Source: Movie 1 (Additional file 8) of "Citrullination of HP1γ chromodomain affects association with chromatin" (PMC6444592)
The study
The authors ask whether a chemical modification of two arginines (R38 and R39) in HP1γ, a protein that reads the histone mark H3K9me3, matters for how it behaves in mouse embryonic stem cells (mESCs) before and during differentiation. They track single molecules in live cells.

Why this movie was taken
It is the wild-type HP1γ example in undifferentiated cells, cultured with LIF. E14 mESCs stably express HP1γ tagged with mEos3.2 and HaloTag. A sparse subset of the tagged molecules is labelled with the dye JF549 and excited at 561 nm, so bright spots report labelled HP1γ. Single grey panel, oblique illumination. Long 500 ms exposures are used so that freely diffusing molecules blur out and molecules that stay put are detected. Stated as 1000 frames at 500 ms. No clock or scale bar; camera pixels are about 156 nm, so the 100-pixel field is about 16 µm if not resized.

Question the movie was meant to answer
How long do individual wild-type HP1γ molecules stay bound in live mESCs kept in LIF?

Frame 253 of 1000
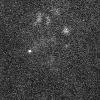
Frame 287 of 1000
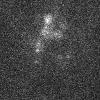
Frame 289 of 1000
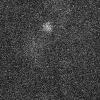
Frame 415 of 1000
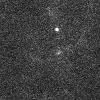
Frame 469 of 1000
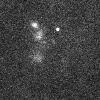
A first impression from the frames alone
A broad, bright HP1γ patch comes back to the same place at 143, 172, 457 and 469. Seen: HP1γ gives a bright patch about 1 µm wide at what looks like the same place in frames 143, 172, 457 and 469. The positions agree within about 0.2 µm by eye in the contact sheets. Weaker signals at 286 and 371 lie within about 0.5 µm, and panels between them (for example 200, 253, 343, 415) show nothing bright there. The notes describe returning point-like holds and later patches, but not this recurrence over more than 300 file frames. Established: mouse H3K9me3 heterochromatin gathers into micrometre-scale foci, and HP1 molecules exchange there quickly. Inference: the site may be a chromatin domain or body that slows arriving molecules without stopping them, so each visit appears as a confined cloud and not a sharp point. Chance overlap is possible: 143/172 and 457/469 may each be one episode, leaving only two independent coincidences.

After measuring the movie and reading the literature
One fixed HP1γ spot flashes on and off
In one stem-cell nucleus a blurred HP1γ spot switches on about 12 times at the same place and then falls silent; its position is too steady for single molecules wandering inside a micrometre-wide domain, but whether it blinks or is bound again and again was not tested.

Two tests that would name the cause could not be run: no z-stack shows whether the patch is out of focus, and no fixed-cell control shows how these fluorophores blink. What follows separates what is seen from what is guessed.

Seen: one HP1γ patch in one wild-type nucleus returns about 12 times between file frames 139 and 469. The count holds at 11-12 over four thresholds, above the shuffled 95% limit each time, although at the lowest threshold the shuffled maximum also reached 12. The first reader's recurrence is therefore confirmed, and was undercounted.

The proposed biology, molecules wandering in a domain about a micrometre wide, does not fit. Without choosing frames by position, 21 of 30 bright detections near the site fall in one core with a scatter of about 0.25 px, or 40 nm, after removing drift. A single molecule roaming a sphere 0.54 µm in radius would scatter by 0.8-1.4 px at the paper's diffusion rates. About 10-20 molecules at once could imitate the steadiness; sparse labelling makes that unlikely but does not exclude it.

The site is either off or, mostly, fully on: 140 off, 14 partial and 21 full exposures in the window, and none full among 325 outside. Activity elsewhere in the nucleus is equal inside and outside, 62.9 and 61.3 episodes per 100 exposures. Among 3 other movies, one has a similar broad site, in an R38/9A cell with LIF: 19 of 32 detections within 1.5 px. Its sharp neighbour has 14 of 15 within 1 px. Movie 4 has none above its null.

Inferred: a fixed, probably defocused source that blinks, or a point that is bound repeatedly. mEos3.2 is known to switch reversibly. Several measurements do not fit simple blinking. The patch is about twice as bright as the clipped held molecule and 3-4 times another held spot; the held molecule stayed on for about 110 exposures; shape residuals barely repeat, 0.08; and patches of like brightness appear 2.5-4 px away at 369-371 and 475-493.

The nearest paper opened, on Sox2 in ES cells, reports binding hot spots and weighs blinking. Only this HP1γ instance is new. In the source paper I read text and Methods and opened Figs 5, 6 and 7; none shows it. Its size filter, under 3 px, may have removed such patches, which is inference.

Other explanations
1. Reader's reading, a domain in which each single visiting molecule roams (about 8%). For: the width; mouse HP1 foci exist. Against: position steadiness and 0 of 325 full exposures outside the window while the rest of the nucleus keeps its rate.
2. Many labelled molecules together in a static domain (about 12%). For: extra light, stable centroid. In simulation about 20 molecules at D=0.1, or 10-20 at D=0.87, give the measured scatter. Against: sparse labelling, only about 2-4 held-spot brightnesses, and dark gaps. Not excluded outright.
3. A fixed site moving through focus (about 7%). For: blur; the bounded window. Against: sigma 2.08±0.17 and mostly abrupt switching. Needs a z-stack, not available.
4. Chance overlap (about 1-2%). Against; for: at the lowest threshold the null maximum equals 12.
5. Camera, compression or repeated frames (<1%). No duplicates among kept frames.

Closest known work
Nearest: PMC4381973 (opened, passages). HaloTag-Sox2 with JF549 in mouse ES cells; stable binding sites form hot spots, 500 ms exposures were used for part of the work, and blinking of bound molecules was considered. Same: cell type, dye, hot spots, blinking problem. Differs: Sox2, clusters of sites and not one site switching on and off. Left as new: only this HP1γ example.
PMC6023872 (opened, passages): reversible on/off switching of single mEos3.2 and PA-JF549. Differs: PA-JF549 is a related dye, not JF549; no chromatin site of this kind.
PMC11472046 (opened, passages): yeast HP1 proteins bind for seconds. Differs: yeast, no site recurrence in passages read.
PMC7163299 (opened, passages): no boundary-held HP1 pool in mouse chromocenters; fibroblast FRAP, not single molecules.
PMC7932698: abstract only; HP1 domains are stable while HP1 exchanges.

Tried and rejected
Rejected: chance overlap; single confined diffuser at the paper's rates; full explanation of the brightness gap by clipping (2.9 clipped pixels per held frame; size of the effect is inferred).
Inconclusive: residual shape correlation 0.08; gap CV 0.65 from 11 gaps; Movie 3 sharp-site fit, SD 0.7 px, contaminated.
Corrected: my first report said the rest of the nucleus ran at half rate after the site stopped. Bright detections do drop after frame 500, but episodes inside and outside the window run at equal rates. My first 18 fitted frames left out displaced ones; the unselected count is 21 of 30. I first stated the multi-molecule rival without a simulation; now simulated and raised. A diffuse area at (42,35) also gives 15 episodes under another threshold, but is loosely placed (scatter about 1.8 px).

